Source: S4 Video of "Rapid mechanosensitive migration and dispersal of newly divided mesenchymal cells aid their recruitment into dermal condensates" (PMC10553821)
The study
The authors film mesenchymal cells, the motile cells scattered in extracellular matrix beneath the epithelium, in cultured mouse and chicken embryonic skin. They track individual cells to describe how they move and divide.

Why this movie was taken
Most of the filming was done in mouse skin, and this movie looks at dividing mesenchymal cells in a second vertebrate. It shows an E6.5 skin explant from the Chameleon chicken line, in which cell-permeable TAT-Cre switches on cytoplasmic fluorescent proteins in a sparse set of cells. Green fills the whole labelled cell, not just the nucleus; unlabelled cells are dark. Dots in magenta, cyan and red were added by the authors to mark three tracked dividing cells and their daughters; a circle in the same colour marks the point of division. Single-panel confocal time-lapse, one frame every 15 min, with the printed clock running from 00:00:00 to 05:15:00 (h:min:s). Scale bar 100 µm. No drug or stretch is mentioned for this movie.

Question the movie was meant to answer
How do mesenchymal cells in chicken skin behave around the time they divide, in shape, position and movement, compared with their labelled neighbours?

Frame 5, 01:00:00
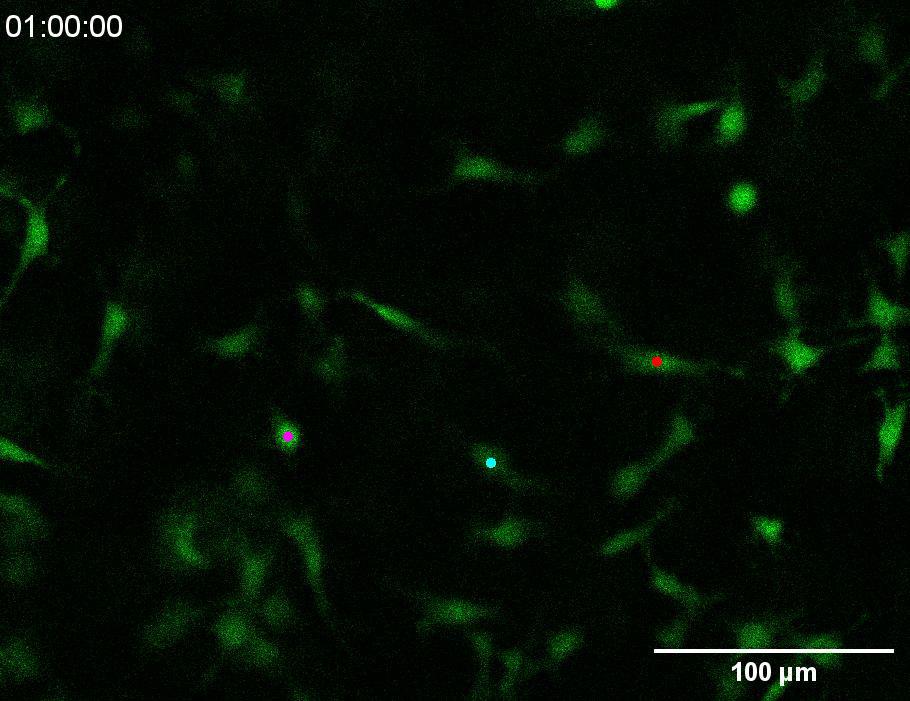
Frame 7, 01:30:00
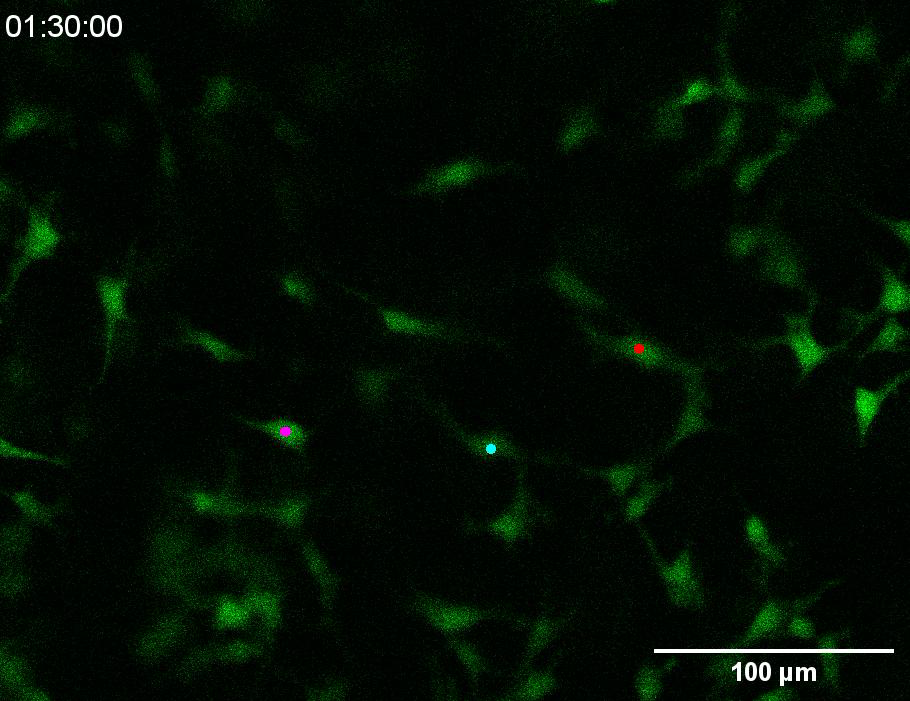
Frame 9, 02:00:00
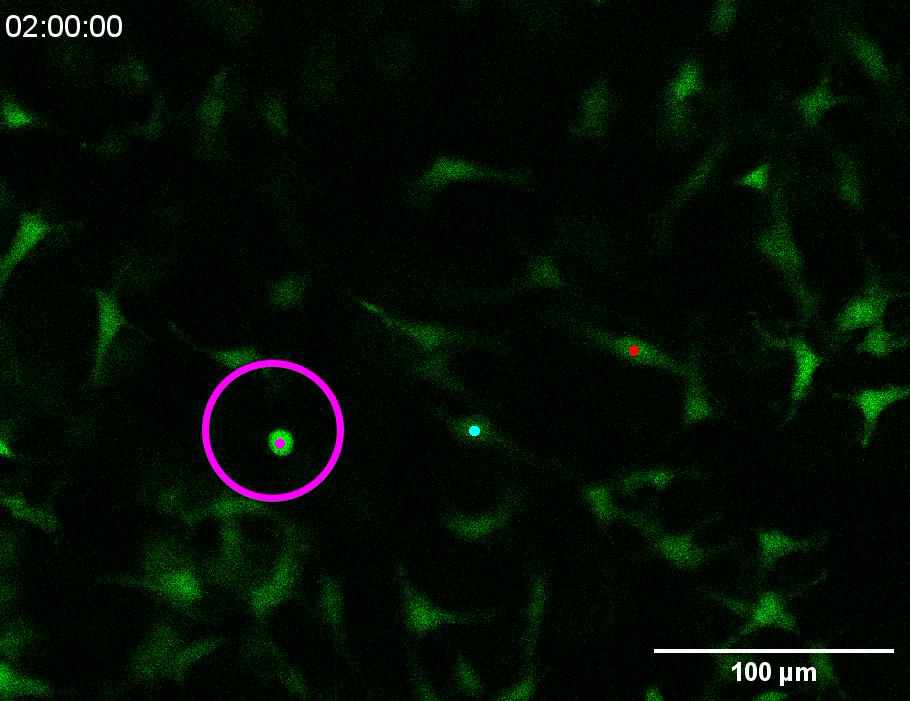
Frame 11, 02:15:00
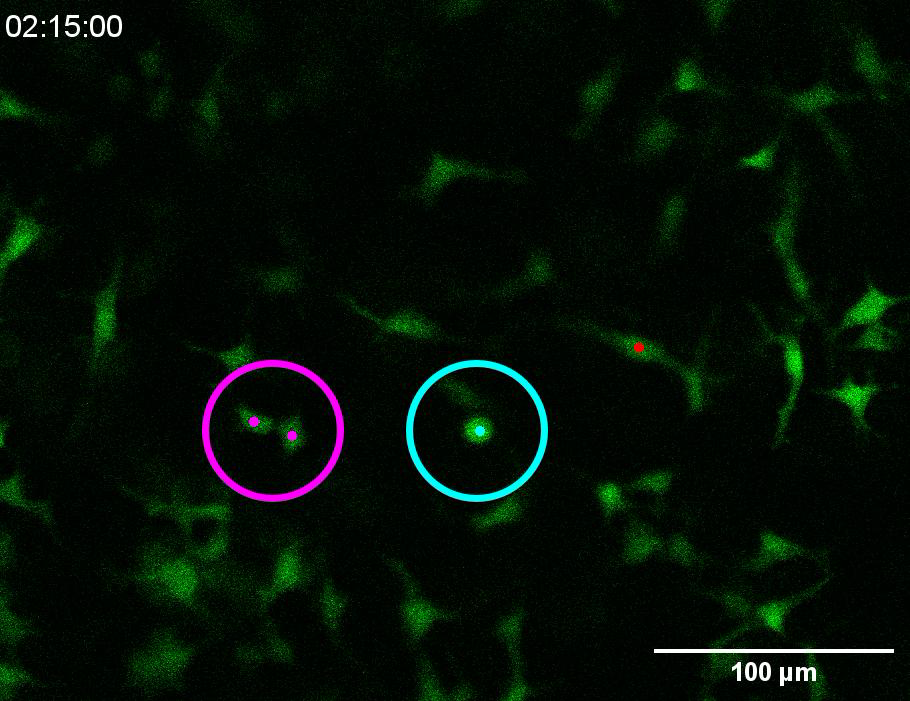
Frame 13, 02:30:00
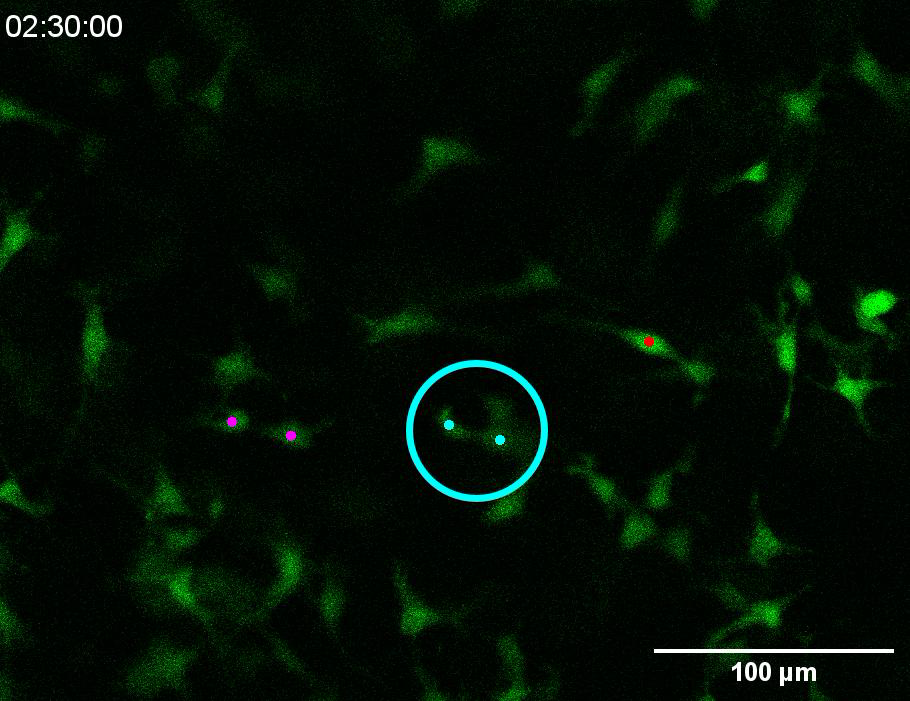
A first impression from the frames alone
The more motile sister lies on the side of the mother's last heading. Frames: the magenta mother drifts toward the left and top of the field before rounding, and its left daughter is the far traveller (about 94 versus 32 µm from the division site). The cyan mother first moves right, then turns back up and left from about 01:15, and its left daughter is the far traveller (about 98 versus 28 µm). The predictor seems to be the latest heading, not the net path. The red cell, displaced along its leading process as it rounds, gives two fast daughters, so the rule is not universal. Inference: a memory of the mother's front (retraction fibres, cortical polarity, matrix track) may survive rounding and be inherited unequally.

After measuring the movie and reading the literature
Farther daughter on mother's last heading: unproven
In three marked chick skin divisions the daughter that ended farther away lay on the side the mother had headed between 60 and 15 minutes before rounding, but one pair is almost tied, the match disappears in other time windows, and the authors' mouse track plots show no such bias, so it may well be chance.

The test that would decide this, many chick divisions scored for the mother's heading just before rounding, could not be run. There is one chick movie with three marked pairs, and the tracking data were not accessible.

The unequal sisters are real in two of the three pairs. Magenta daughters ended 94 and 32 µm from the division point and cyan daughters 99 and 28 µm; the red pair was nearly tied, 99 and 108 µm. Field drift is modest and subtracting it leaves the difference. One magenta and one cyan daughter finish together in a clump with another labelled cell, so their end points are uncertain.

With the first reader's window, 60 to 15 min before rounding, the mother's heading points to the farther sister's side in three of three pairs, including red, which the reader had counted as an exception. Luck would give this one time in eight, and red's 'farther' sister leads by only 9 µm. The headings are short (6, 13 and 6 µm) against dot jitter of up to about 3 µm. Other windows disagree: one of three for the whole path or for 120 to 60 min, two of three for the full hour (one after drift correction), none of three for the last 15 min, when the rounding body recoils.

Mouse divisions give no consistent support. Six in movies S1, S3, S5 and S8 split two front, two rear or sideways, and two that flip with the window, although most of these mothers hardly moved. In the authors' own plots of 23 mouse mitoses, 17 readable by eye, the farther sister was clearly in front in six, clearly behind in seven and sideways in four. Those plots cover the mother's whole track, so they argue against a general rule, not against a brief memory in chick.

The paper reports rapid dispersal of newborn cells and some daughters following retained processes; I found no mother-heading analysis, but its chicken figure, S2, was unavailable. The nearest work opened shows front-rear inheritance in cells that keep their shape through mitosis, while strongly rounding cells divided into near-equal sizes.

I conclude that unequal sisters are seen, and the heading match is most likely chance plus window choice, with about a 12% chance of a real short-lived bias. Retraction fibres, polarity and matrix tracks are untested: a cytoplasmic label cannot show them. The authors' chicken tracks (62 mothers) could settle it.

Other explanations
1) A short-lived front memory surviving rounding: about 12%. For: 3 of 3 at 60-15 min; magenta has a leftward process at frames 7-8. Against: window dependence; red is near-tied; S5 magenta goes sideways/rear. Mechanism untestable with a cytoplasmic label. 
2) Shared tissue direction or drift to the left/up: about 8% as the main cause, more as a contributor. For: -69 px in the left window; both clearly far sisters go left; both magenta sisters go up-left. Against: unequal sisters remain after all-field subtraction; red-right goes 108 µm right. Local drift was not subtracted, so a local flow is not excluded. 
3) Neighbour contacts or matrix paths set which daughter goes far: about 10%. For: the far cyan and near magenta daughters converge on one labelled cell. Against: matrix and unlabelled cells are invisible; not tested. 
4) Following a process retained through mitosis: reported by the authors for S5. In S5 cyan the far daughter leaves along it, opposite to the mother's 35 µm advance but along her last 30 min. In chick the marked cells round up, and a thin process would not be resolved.

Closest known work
Nearest opened: PMC7619237 (passages): endothelial tip cells and neural crest leaders that keep their shape through mitosis divide into leading and trailing daughters of different size; strongly rounding cells gave near-symmetric sizes. Same: mother front-rear shape carried into daughters. Differs: chick dermal cells here round up, and displacement, not size or fate, was measured. 
PMC10553821 (opened): same movie; unequal sisters are plotted in mouse, no heading rule found. 
Abstracts only: PMC4931277 (shape memory biases daughter fate despite rounding), PMC7521479, PMC7614879, PMC4910015 (retraction fibres or adhesions carry interphase memory into division axis). 
Left as new, if true: that a rounded mother's recent heading biases which sister disperses farther. Three searches on migration memory and one on sister motility found no report; these were title/abstract searches only.

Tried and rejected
All-field drift as sole cause: unequal sisters survive subtraction; local drift not subtracted. Windows from 15 to 120 min and the whole path: rule not stable. Unmarked chick divisions: identity uncertain before and after rounding, not used, so no extra chick pairs. Mouse table uses hand-read positions; only the S5 cyan mother was checked by segmentation, and it moved up and then back down. S1 Fig C was read by eye; 6 of 23 panels left out because the mother barely moved or was unreadable. Runs that failed or returned nothing: checks (rerun as 15), 36. Tracking spreadsheet not accessible. My first draft called the rule not real; I withdrew that because red also agrees at 60-15 min.

